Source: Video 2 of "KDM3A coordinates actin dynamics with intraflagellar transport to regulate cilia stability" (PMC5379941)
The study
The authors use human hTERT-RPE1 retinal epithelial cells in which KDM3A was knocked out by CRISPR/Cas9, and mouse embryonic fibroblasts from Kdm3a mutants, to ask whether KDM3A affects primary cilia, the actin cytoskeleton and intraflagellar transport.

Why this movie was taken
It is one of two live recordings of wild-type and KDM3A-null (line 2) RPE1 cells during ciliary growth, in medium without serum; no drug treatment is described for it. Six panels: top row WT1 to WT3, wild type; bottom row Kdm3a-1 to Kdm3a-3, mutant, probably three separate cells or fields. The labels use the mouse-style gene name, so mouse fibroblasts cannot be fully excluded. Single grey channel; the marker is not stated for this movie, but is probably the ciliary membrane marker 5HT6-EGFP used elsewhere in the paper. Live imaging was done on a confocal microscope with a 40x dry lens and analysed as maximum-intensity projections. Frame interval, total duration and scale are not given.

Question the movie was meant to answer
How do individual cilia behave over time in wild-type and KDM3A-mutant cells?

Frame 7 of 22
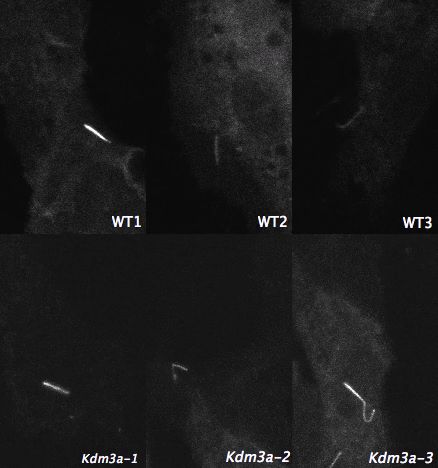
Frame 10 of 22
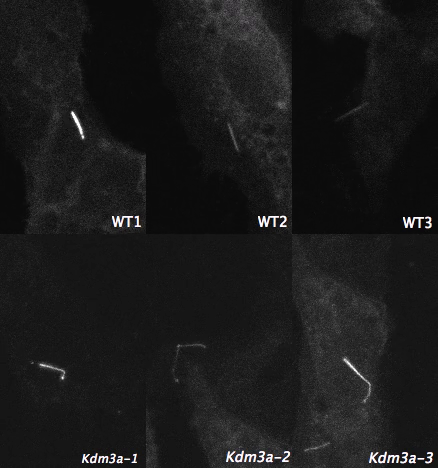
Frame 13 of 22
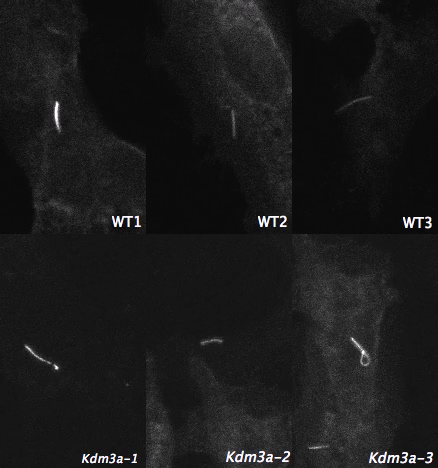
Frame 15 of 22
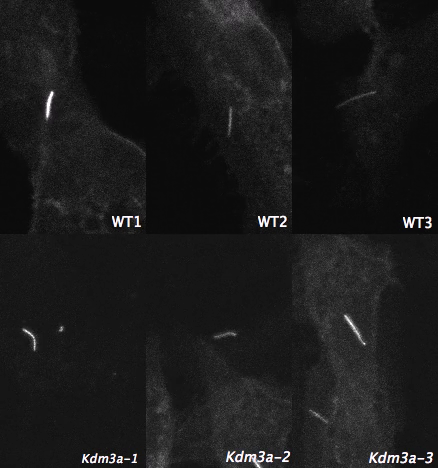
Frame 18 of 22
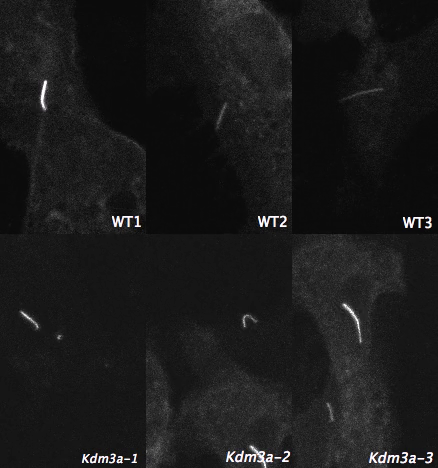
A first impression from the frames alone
Tip bulge, thinning neck and scission, with the bulge visible several frames before release. Seen: a bright terminal spot appears by frame 10, persists through frames 11 to 13 as the cilium reaches its longest span and the neck behind it fades, then lies apart from a much shorter shaft at frame 14. Known: actin-dependent ectocytosis from cilium tips is described in other cells. Unusual here: the bulge is present for about three intervals before separation, and the cut takes a large part of the length, not just a small vesicle. Inference: membrane or cargo arriving faster than it is retrieved could swell the tip, and the stretched neck may lack microtubules. The mechanism is not visible.

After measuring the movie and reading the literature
Mutant cilium swells at tip, then sheds it
In one KDM3A-mutant cell the cilium lengthens, carries a bright blob at its tip for about half an hour, then loses the blob and returns to roughly its earlier length; the source paper already reports such bulges and their shedding, and similar events are published in other cells.

A primary cilium is a membrane sleeve over microtubules, and cells can discard its tip as a vesicle. No tubulin, actin or IFT was imaged here, so the cause cannot be tested; what follows is shape and brightness of one cilium.

The sequence the first reader described is real in 1 of 3 mutant panels. Video 2 is a close-up of Video 1, marked with 5HT6-EGFP and stamped every 11 min. From frame 10 the cilium lengthens to about 9 um with a bright spot on its free end, while the neck behind dims to about 28% of the proximal shaft at frame 13. At frame 14 the spot lies apart. The bulge is thus visible for at least 33 min.

'A large part of the length' needs care. Reach falls by 42% with my hand-set ends, but 23-42% with automatic ones. Shaft plus spot carry 106% of the earlier label, or 101% in Video 1, and the spot only about 27%. Total label can change by 8%, once 19%, between frames without a cut, so this balance is approximate. Label in the first 18 px rises at the cut, which suggests that part of the neck recoiled.

Two measurements speak against a tip swelling by steady delivery. Label within a small circle at the tip is no higher at frame 13 than at 9, and in a larger circle it falls, although the bent shaft inflates frame 9 and a measure along the cilium does rise. Whole-cilium label rises by about a third from frames 1-4. Excess import and local compaction both remain possible.

Tilt may add to the length changes but cannot make a spot that leaves. A vesicle already touching the tip is unlikely, not excluded. Stress is a fair driver: this cilium is gone by frame 20, Kdm3a-3's collapses at 22, and a cell in Video 1 rounds up.

Kdm3a-2 releases a tip spot at frame 22 without a long-lived bulge; 0 of 3 wild-type cilia do so, judged by eye. These panels were chosen by the authors. No independent movie repeats the full sequence.

The paper already states it: bulges 'and their shedding observed during live imaging', and Fig. 6A shows this cilium. In 5HT6-marked fibroblasts cilia swell, shed a tip vesicle and shorten by 44.5%; RPE1 cells lacking CCRK shed bulged tips. Only the timing and label budget of one cilium are left.

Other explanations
1. Tilt of a rigid cilium in a projection: can explain part of the length changes at frames 5-8 and 13-14; does not explain a dim neck with a bright end or a spot that leaves. Main cause about 10%, partial contribution about 35%.
2. A separate vesicle already touching the tip: the spot keeps its place at the end through reorientations, and other dots in the panel are much fainter (about 350-460, frame-1 dot 955, against 4,481). About 8%; the 0.75 NA dry lens cannot exclude it.
3. Shaft between persists out of focus: label is accounted for and the gap lasts frames 14-18. About 3%.
4. Stress or transfection drives general break-up: this cilium fragments at 19, about 55 min later; Kdm3a-3's main cilium drops from 17,787 to dots of 4,254 and 1,117 in one frame (21-22), and a mutant cell in Video 1 rounds up and leaves debris. Compatible with shedding; as the driver about 35%.
5. The blob end is the base: it is the flexible end that sweeps round. About 5%; no basal marker.

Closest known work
PMC8789910 (opened), nearest: NIH3T3 cilia with 5HT6-mCherry after PIP2 synthesis; swelling at 1 h, vesicle leaving the tip at 1.5 h, shortened cilium at 2 h; vesicle cases shorten by 44.5%; actin-dependent. Same: marker receptor, swelling before release, size of cut. Differs: induced by PIP2, other cell. Left as new: only the 11-min label budget of one cilium.
PMC8500422 (opened): CCRK-knockout RPE1, bulged IFT-loaded tips released as vesicles, live every 5 min. Same cell type; other gene and marker.
PMC6219037 (opened): glioma cilia, tip excision and scission far from the tip, about 1-5 um pieces. Same: large cut.
PMC11724091 (opened): Bbs4-null fibroblasts, receptor foci at the tip before ectocytosis. Same: focus before release.
PMC6699714 (opened): whole-cilium and some distal shedding; relevant to frames 19-20.

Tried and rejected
Automatic end-to-median score in all panels: rejected, since cell-edge signal contaminates WT1 frames 1-6, the Kdm3a-2 trace is faulty in frames 2-4 and Kdm3a-3 was not tracked; the wild-type absence is therefore by eye. Single length loss of 42%: widened to 23-42% after automatic ends. Strict label conservation: weakened to the 8-19% control variation. Net delivery to the tip: not supported by apertures. Video 1 as a repeat: rejected, same cells. Crop exit as cause of cilium loss: rejected from uncropped Video 1. Repeated frames: none, frame differences steady at about 4.6-5. Frame 17 hand-set length (16.1 px) is short by my end point and not used.

